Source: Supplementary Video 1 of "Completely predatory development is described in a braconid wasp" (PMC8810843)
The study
The authors describe a new species of the wasp genus Bracon from Kerala, India. Its larvae live in leaf galls of the cinnamon tree Cinnamomum verum. The galls are induced by the eriophyid mite Aceria doctersi and are lined with erineal hairs, on which the mites feed. The authors dissect galls, count mites and wasp stages, and describe the larvae and adults.

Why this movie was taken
To document the behaviour of living larvae within gall tissue. Galls were dissected under a Leica S8 APO stereozoom trinocular microscope and behaviour was recorded with a hand-held smartphone connected to it, so the view may shift and refocus. Single colour view; no stain or fluorescent marker is described. The final instar is described as dull white with a yellowish head capsule, 13 body segments, dorsal protuberances and many setae, 1.8–2.1 mm long; the instar in each shot is not stated. No clock or scale bar is visible in the first and last frames; many file frames are duplicates.

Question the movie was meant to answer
What does the wasp larva do inside the gall, and how does it move its body and mouthparts and interact with its surroundings?

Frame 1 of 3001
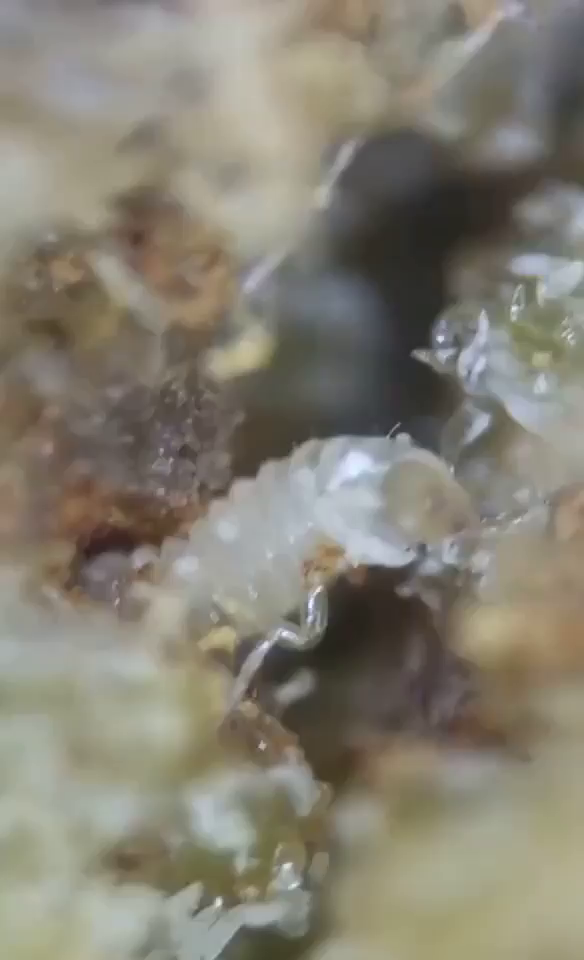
The system is a small three-way community inside a cinnamon leaf gall: plant tissue reshaped by eriophyid mites, the erineal hairs the mites feed on, and a Bracon larva living among them. Braconid larvae are legless, so this one must move by contracting its body-wall muscles against pressurised haemolymph, with its protuberances and setae probably giving grip on the cavity walls. Its sclerotised head capsule carries small mandibles. Most known Bracon larvae feed externally on concealed insect hosts; in a mite gall the food could instead be mites, plant tissue or another gall inhabitant, and watching the mouthparts should help separate these.

Here the larva bridges an opened cavity, its hind end lodged against browned, probably damaged or dead gall tissue and its front segments arched across the gap. The head is bent down, with the mouthpart region close to glassy, hair-like strands on the opposite wall, a posture that would suit probing or feeding. The pale, plump, clearly segmented body with fine dorsal setae fits the described larva, though the instar cannot be judged without scale. No mite can be identified with confidence, and one frame cannot show whether the mouthparts are working. Dissection has also exposed a normally enclosed animal, which may affect its behaviour.

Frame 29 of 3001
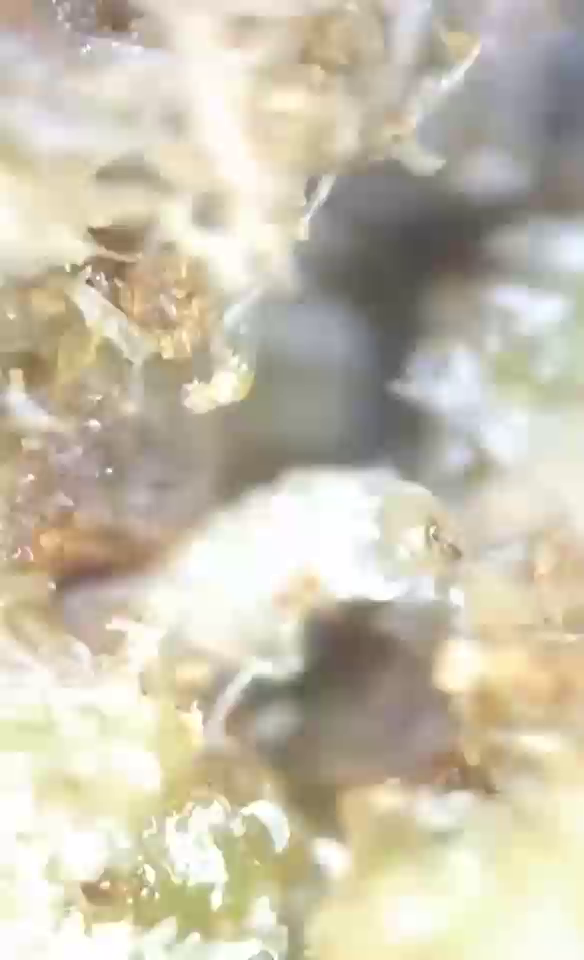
The larva holds its station across the cavity over this short stretch. Its hind segments stay lodged in the browned tissue and its front end keeps the same arch, and the small displacement of the body is shared by the surrounding gall wall, so it is not crawling. No contraction wave passes along the segments. Holding such an arch without legs probably takes steady body-wall muscle tone against haemolymph pressure, with the hind end wedged as an anchor.

What is new is a small dark-brown structure at the front of the head, facing the opposite wall, where there was only a diffuse brownish patch before. It is probably the mandibles or nearby hardened mouth frame, since tanned cuticle is expected where a soft larva must pierce or grip. Refocusing and brighter light coincide with its appearance, so this is not evidence that the mandibles opened. No bite, prey or swallowing is visible, leaving the food source unresolved.

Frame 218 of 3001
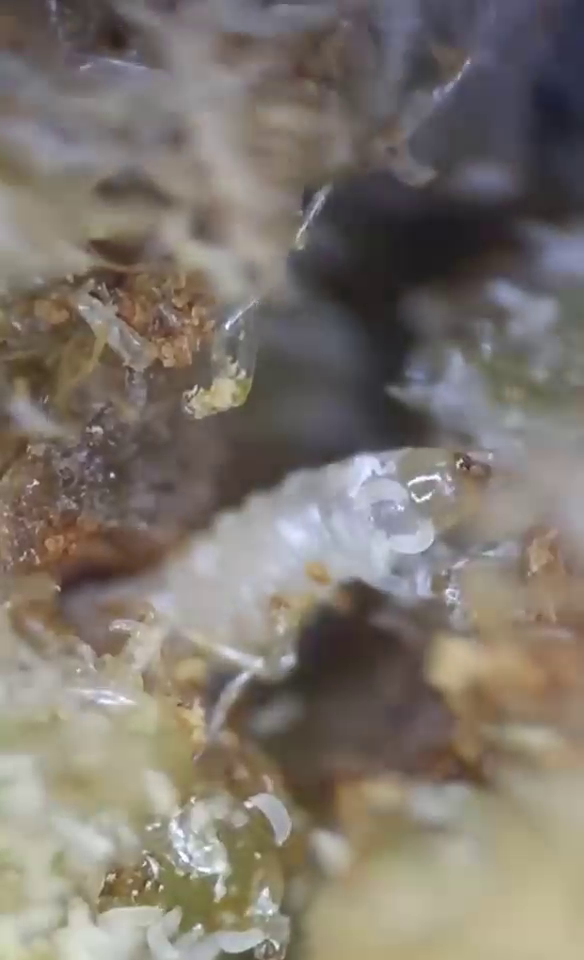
The larva breaks its pause and sweeps its front end through the cavity while its hind segments stay wedged in the browned tissue. It first rears its head off the opposite wall, bringing the brown mouthparts into view, then bends back down and finally stretches the head forward. This looks like local searching rather than crawling. Dorsal and ventral longitudinal muscles probably act in opposition to raise and lower the front, with pressurised haemolymph supporting the extension. The dark structure moves with the head, which supports its being mouthparts, but no bite is resolved.

Pale, crescent-shaped bodies lie on the segments just behind the head, with similar ones on the gall tissue below. Their worm-like form and size relative to the larva suit eriophyid mites, so the community's mites are now probably in view, though curved hairs remain possible. Those on the larva change arrangement, by their own movement or its flexing. They are out of the mouthparts' reach here, so contact is not yet predation.

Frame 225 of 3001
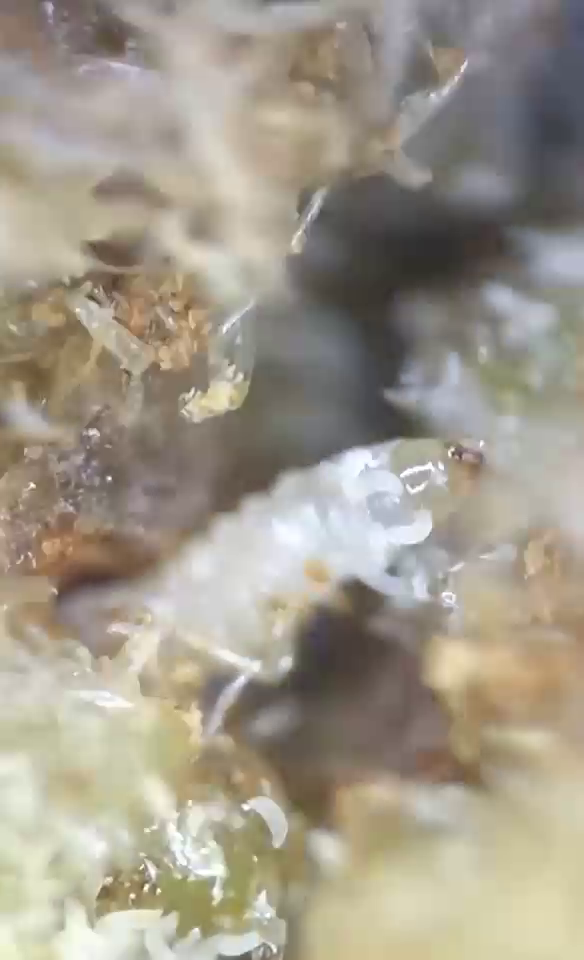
The larva keeps its front end stretched across the cavity and lifts it only slightly, with the head and first segments rising a little relative to the gall wall while the hind segments stay wedged. Such a small lift fits a fine postural adjustment within the searching movement, probably a slight rise in dorsal muscle tone against haemolymph pressure. No contraction wave runs along the body, so it is still not crawling.

The brown mouthparts travel with the head and tilt slightly, but no separate opening or closing of the mandibles can be made out, and nothing is being seized. The probable mites behind the head rise with the segments they lie on and keep their arrangement, so they are being carried, without visible crawling of their own. Their contact with the larva's cuticle draws no visible response, and they remain away from the mouthparts. Feeding is still undemonstrated.

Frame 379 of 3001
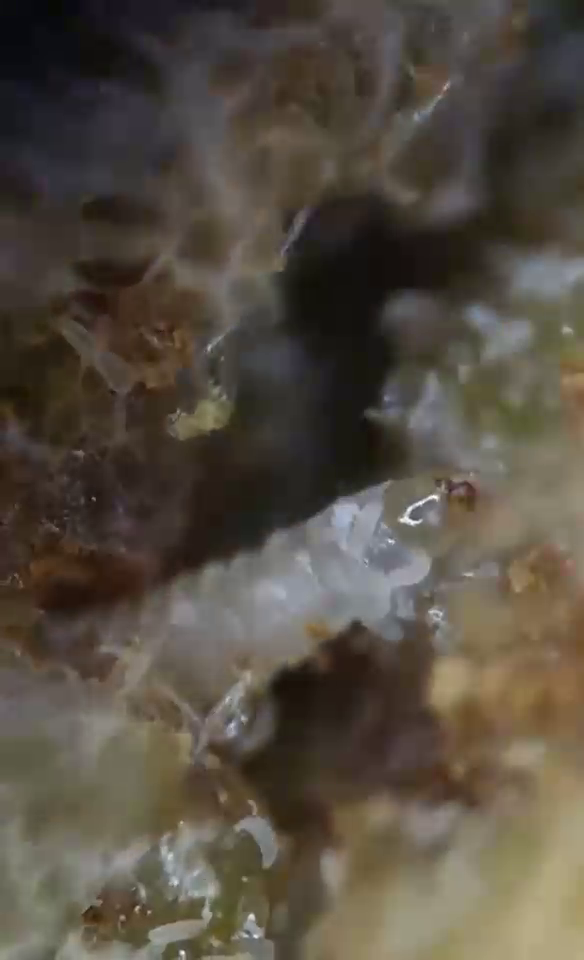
The larva keeps searching from its anchored hind end, now swinging and retracting its head as well as raising and lowering it. The front first stays stretched across the cavity, then draws back and turns so that the head capsule appears face-on, a rounded disc with the brown structure near its centre. That position strengthens its identification as mouthparts. The head then reaches out again to nearly the same place, leaving the body straighter and slimmer. Uneven contraction of longitudinal muscles probably turns and shortens the front, and squeezing by circular or oblique muscles then drives haemolymph forward to re-extend it. The larva has not travelled.

A brief shift of focus during the retraction shows many pale, worm-like bodies on the gall tissue below, strengthening the case for a dense mite colony. Those behind the larva's head are rearranged afterwards, probably by its flexing, though their own crawling is possible. No mandible stroke or seized mite is resolved, so this could be searching or a reaction to exposure.

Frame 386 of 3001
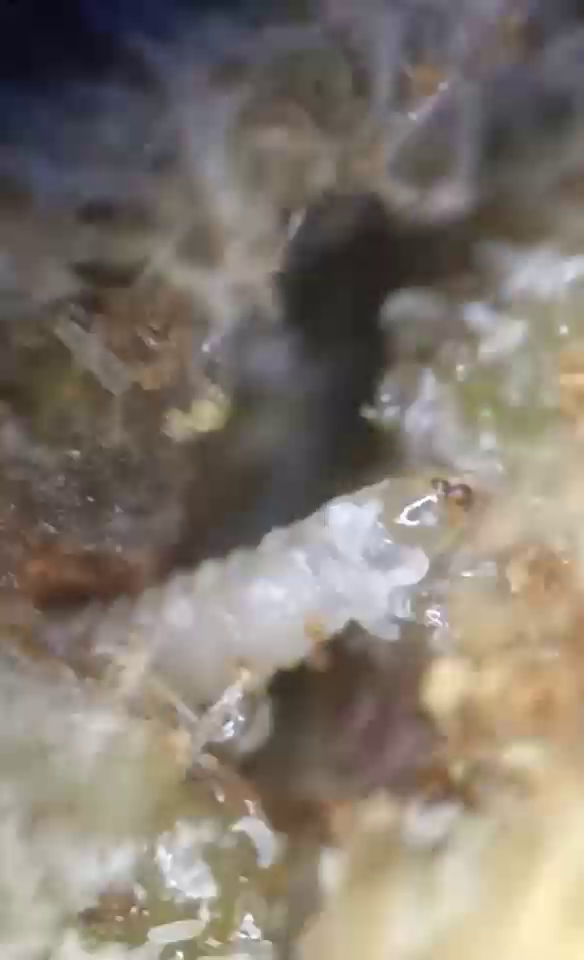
The larva pauses with its front end stretched out, and the body does not visibly change over this short interval. Its hind segments stay wedged, its outline is the same, and the brown mouthparts keep their place at the opposite wall. Holding this reach probably takes sustained muscle tone against haemolymph pressure. The scene brightens through camera exposure, so the whiter body and paler cavity are not physiological changes.

The brown structure now looks two-lobed, which would suit paired mandibles or their hardened bases, but no stroke, bite or prey is resolved. The yellowish, translucent front bearing it is the head capsule, while the segments behind are opaque white, probably from fat body beneath thin cuticle. Some pale lobes just behind the head seem to merge with this body, and in so short a view larval protuberances cannot be told from mites lying on the cuticle. The separate worm-like bodies on the gall tissue below are clearer mite candidates, and none visibly crawls here.

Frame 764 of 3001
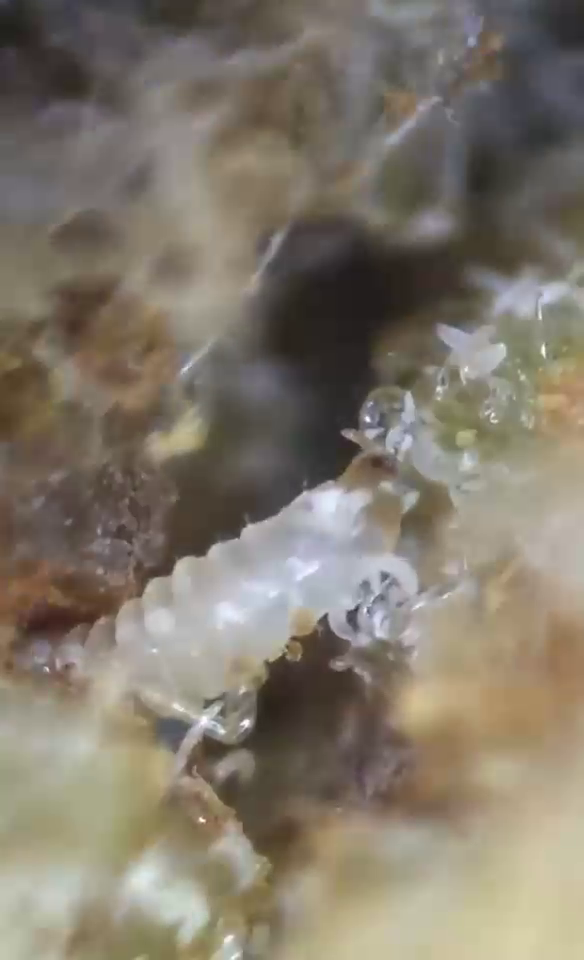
The larva now appears to seize and work a mite. It abandons its outstretched reach, swings and bends its head several times, then brings its mouthparts to the opposite wall, its hind segments still wedged. Around frame 571 a smooth, opaque, tapered body spans the gap between the dark mouthparts and the wall. By about frame 601 its far end is free, so the larva has pulled it off its attachment. Held at the mouthparts, its exposed part loses nearly half its length by frame 619, then crumples and turns, and only a small pale wedge, about a quarter of the original length, is left by frame 679. Turning foreshortens it somewhat, but the dark mouthparts change outline against it throughout, as expected if mandibles crush a soft body while its fluids or tissue are taken in. Its smooth, opaque form suits an eriophyid mite better than a glassy erineal hair. Near frame 757 the head lifts away and the wedge stays at the wall, a discarded remnant. Separate mandible strokes and swallowing are not resolved.

A slender pale body beside the front segments extends outward, then curls into a hook and nearly a ring, while the adjoining larval segments keep their shape. This independent bending makes a live eriophyid mite the best reading. The larva does not turn toward it.

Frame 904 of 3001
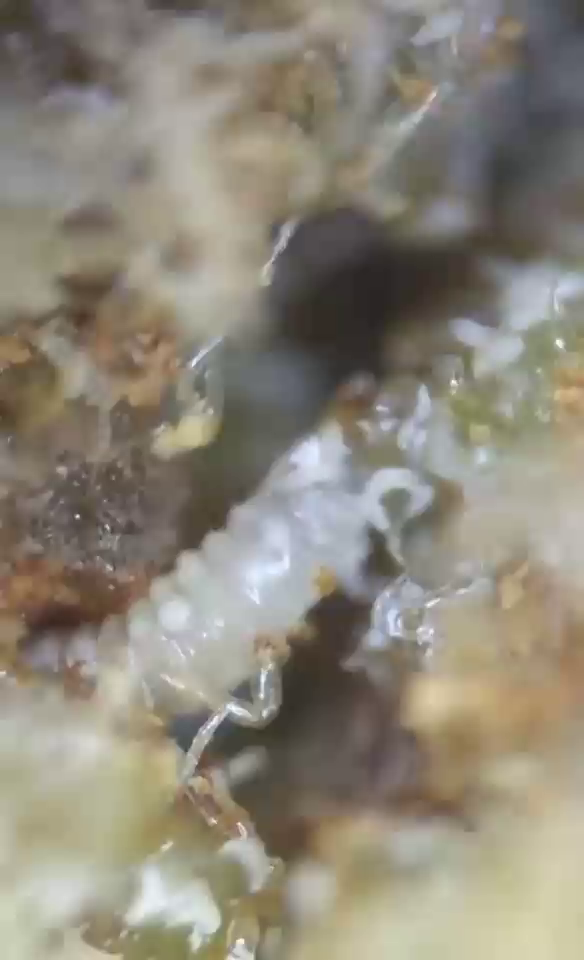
The larva leaves the pale remnant at the wall and searches for its next contact. It draws back, bends its head down and in, then raises its front half and brings its head up against a cluster of pale bodies higher on the same wall, finally reaching higher still. The small wedge it had been working stays with the wall and its hairs throughout, so it is no longer held. The hind segments stay wedged, but the lift now includes the middle trunk, whose orange specks on the underside ride up with it. Dorsal longitudinal muscles probably steepen the body about this anchor while haemolymph pressure extends the head. Moving on within the same patch suggests local foraging among neighbouring mites, although the head covers the new contact and no second body is seen seized.

The slender probable mite remains attached to the front segments by one end and keeps bending, its free end changing from a hook to a wide loop. Eriophyids are known to stand on the lobes at their tail end and arch the body [PMC5478656], which would explain this posture. The larva's head points away from it. Under the trunk, a glassy erineal hair looks straighter and sharply kinked, possibly tugged by the rising body, though refocusing also exposes it.

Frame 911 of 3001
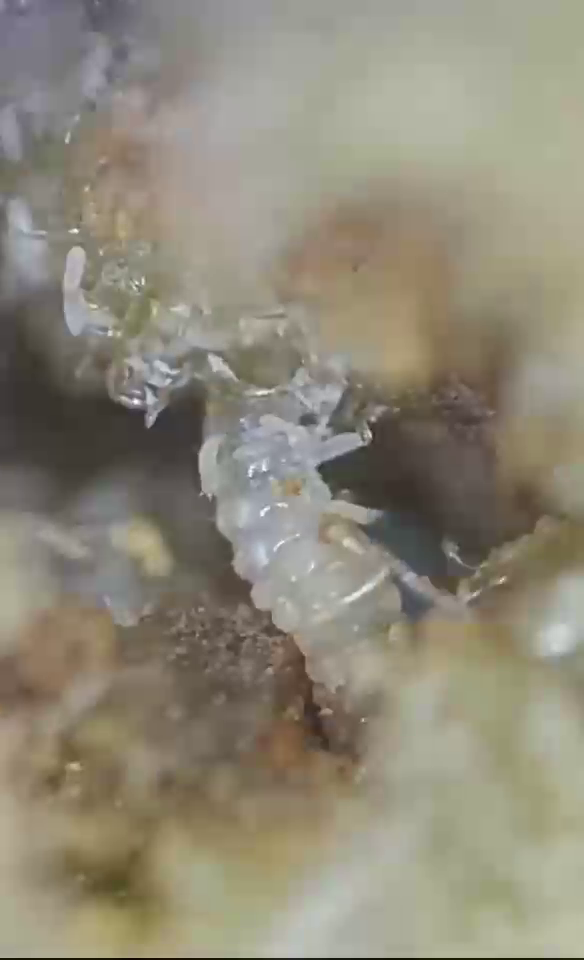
The larva is now seen with its front end pushed against a tangle of glassy erineal hairs and pale bodies on the opposite wall, its hind segments still set in browned tissue. The recording cuts to a new view here, so this turn of the body is not a rapid movement, and how the larva reached the posture is unseen. The orange speck on its trunk and the similar dark, granular tissue near its hind end suggest the same animal. The head capsule and mouthparts are hidden, so it could be feeding, probing or simply braced.

Several slender, blunt, pale bodies now stand out from the front segments, some projecting freely into the cavity, and a similar one lies on the nearby gall wall. Their matching form strengthens the reading of eriophyid mites using the larva as a surface, held perhaps by their tail lobes. None visibly bends in this brief view, and the larva shows no response to them.

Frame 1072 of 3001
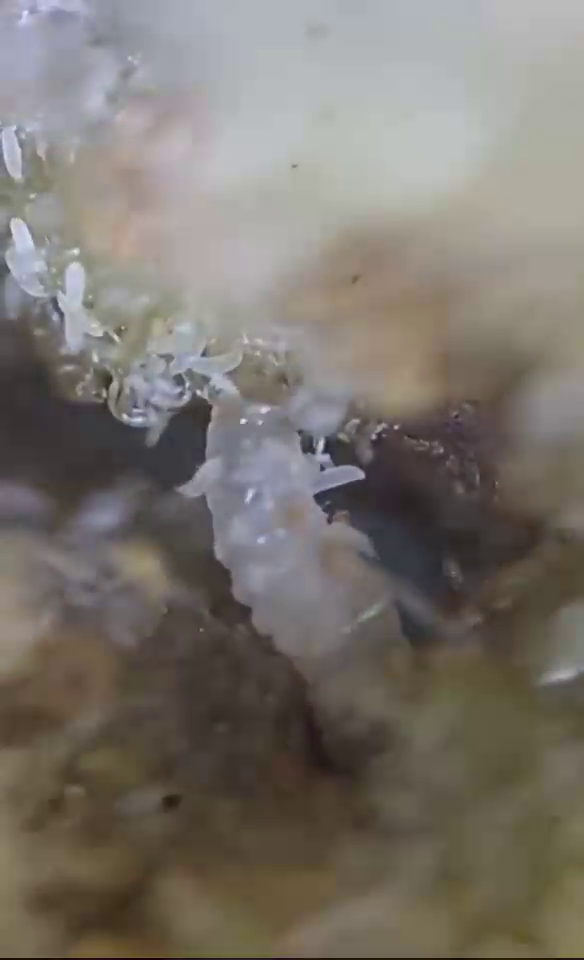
The larva works its mouthparts at the mite-bearing wall while its hind segments stay wedged, and no contraction wave travels along the trunk. Its head capsule comes into view among glassy hairs as an amber cone with a dark-brown tip. The tip changes from a point to a loop and then to a flat bar within a few tens of frames (roughly 980 to 1050), while the cone tilts from side to side. Focus changes too, but these repeated changes of outline against a still trunk favour neck and mouthpart muscles moving the head and probably the mandibles. Whitish material lies against the dark parts around frames 1039 to 1051. It could be a mite being handled or material on the hairs; no body is seen being taken from the wall here, so feeding is likely but unshown in this interval.

Sharper focus on the wall reveals many slender, blunt bodies standing out from it, some in pairs, matching those on the larva and strengthening the case for a dense mite colony. One on the larva's flank first lies along the cuticle, then its free end swings outward into the cavity while the segments beneath barely change. That looks like the mite's own bending, with its other end still attached. The larva does not turn toward it.

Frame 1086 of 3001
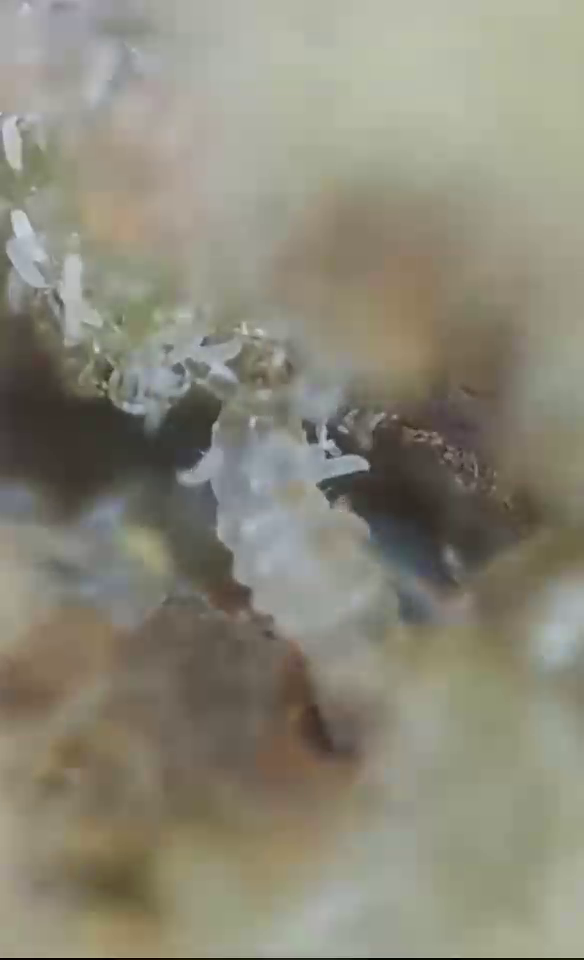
The larva keeps its head at work in the mite-bearing wall with its hind segments wedged and no contraction wave along the trunk. The foremost part shifts only slightly against the neighbouring hairs, while the trunk holds its line. Such a small adjustment would suit neck muscles working the head against a stiff, haemolymph-filled body, although refocusing could account for part of it. By the end, dark-brown marks lie on both sides of a small whitish piece at the head, as they would if paired mouthparts enclosed it. The piece cannot be traced to a mite, and the mandibles are not resolved singly, so this favours handling of food without demonstrating it.

The probable mites on both flanks keep their places, and the free one's tip curves only a little, so they remain attached without visible crawling. Those on the wall also stay put. The brightening and fading reflect lighting or camera exposure, not a change in the larva's tissue.

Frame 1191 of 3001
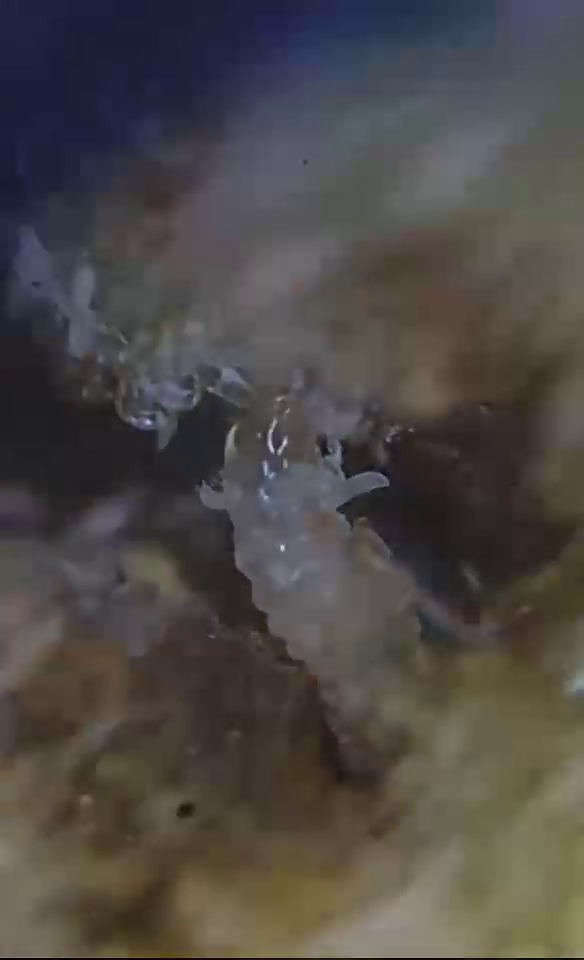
The larva works a pale, soft-looking piece at its mouthparts while the trunk stays braced. The dark-brown mouth frame is now clear at the wall. It forms a narrow cup around a white piece near frame 1099, a flat bar soon after, and a broad, arched frame near frame 1141. By about frame 1160 it encloses a compact white lump that travels with the head as it tilts from one side to the other. Paired brown edges changing shape around a lump that moves with them are what gripping and chewing should look like, so feeding is now the best reading. The lump is probably part of a mite, although its capture was not seen, and single mandible strokes and swallowing are not resolved.

Behind the mouthparts, the smooth, yellowish dome with paired reflections is the head capsule, the same structure as in the earlier view. It tips and draws in, then pushes out again from the pale collar of front segments, probably by muscle retraction and haemolymph pressure.

The probable mite on one flank swings from drooping to outstretched, then curls into a hook while the opposite one barely bends. Its free end bears fine projections, possibly the legs, which eriophyids carry at the front; that would fit attachment by the tail. The larva does not turn toward it. The final darkening is a lighting or exposure change.

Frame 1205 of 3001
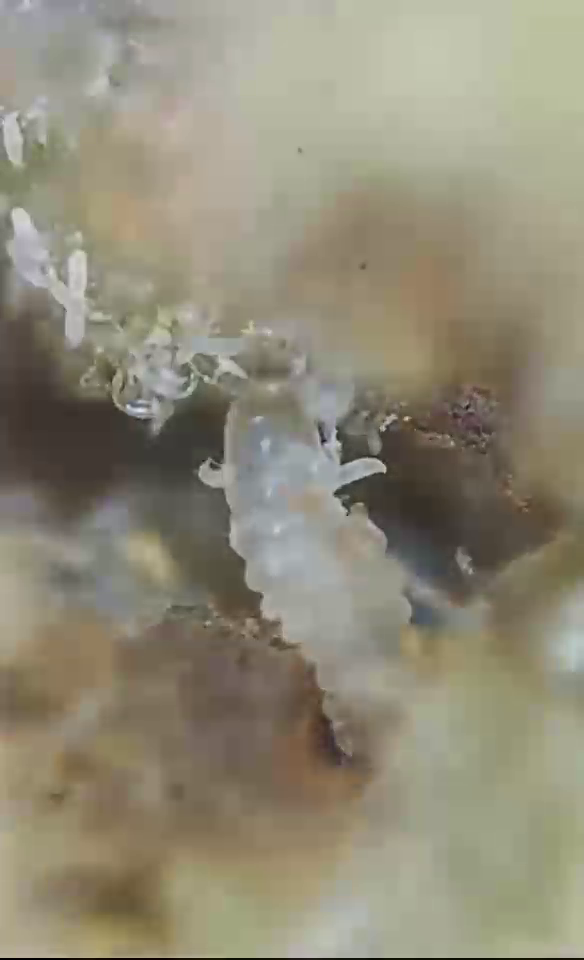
The larva keeps its head at the mite-bearing wall and tilts it slightly while the trunk and wedged hind segments hold their line. The yellowish head capsule begins a little tapered and inclined, then looks broader and squarer behind the wall. The paired reflections on it disappear at the same time, which fits a turn of the hard capsule by the neck muscles, although the large brightness swing and softer focus contribute. A brownish band remains where the mouthparts meet the wall, and a small pale, pinkish lump lies beside it before and after the turn. The lump therefore probably stays with the mouthparts, but no mandible stroke or swallowing can be made out in so short a view.

The two probable mites on opposite flanks keep their postures, one hooked and one outstretched, with at most a slight change at the tip. They move with the segments that carry them, so both appear firmly attached, and the larva again makes no turn toward them.

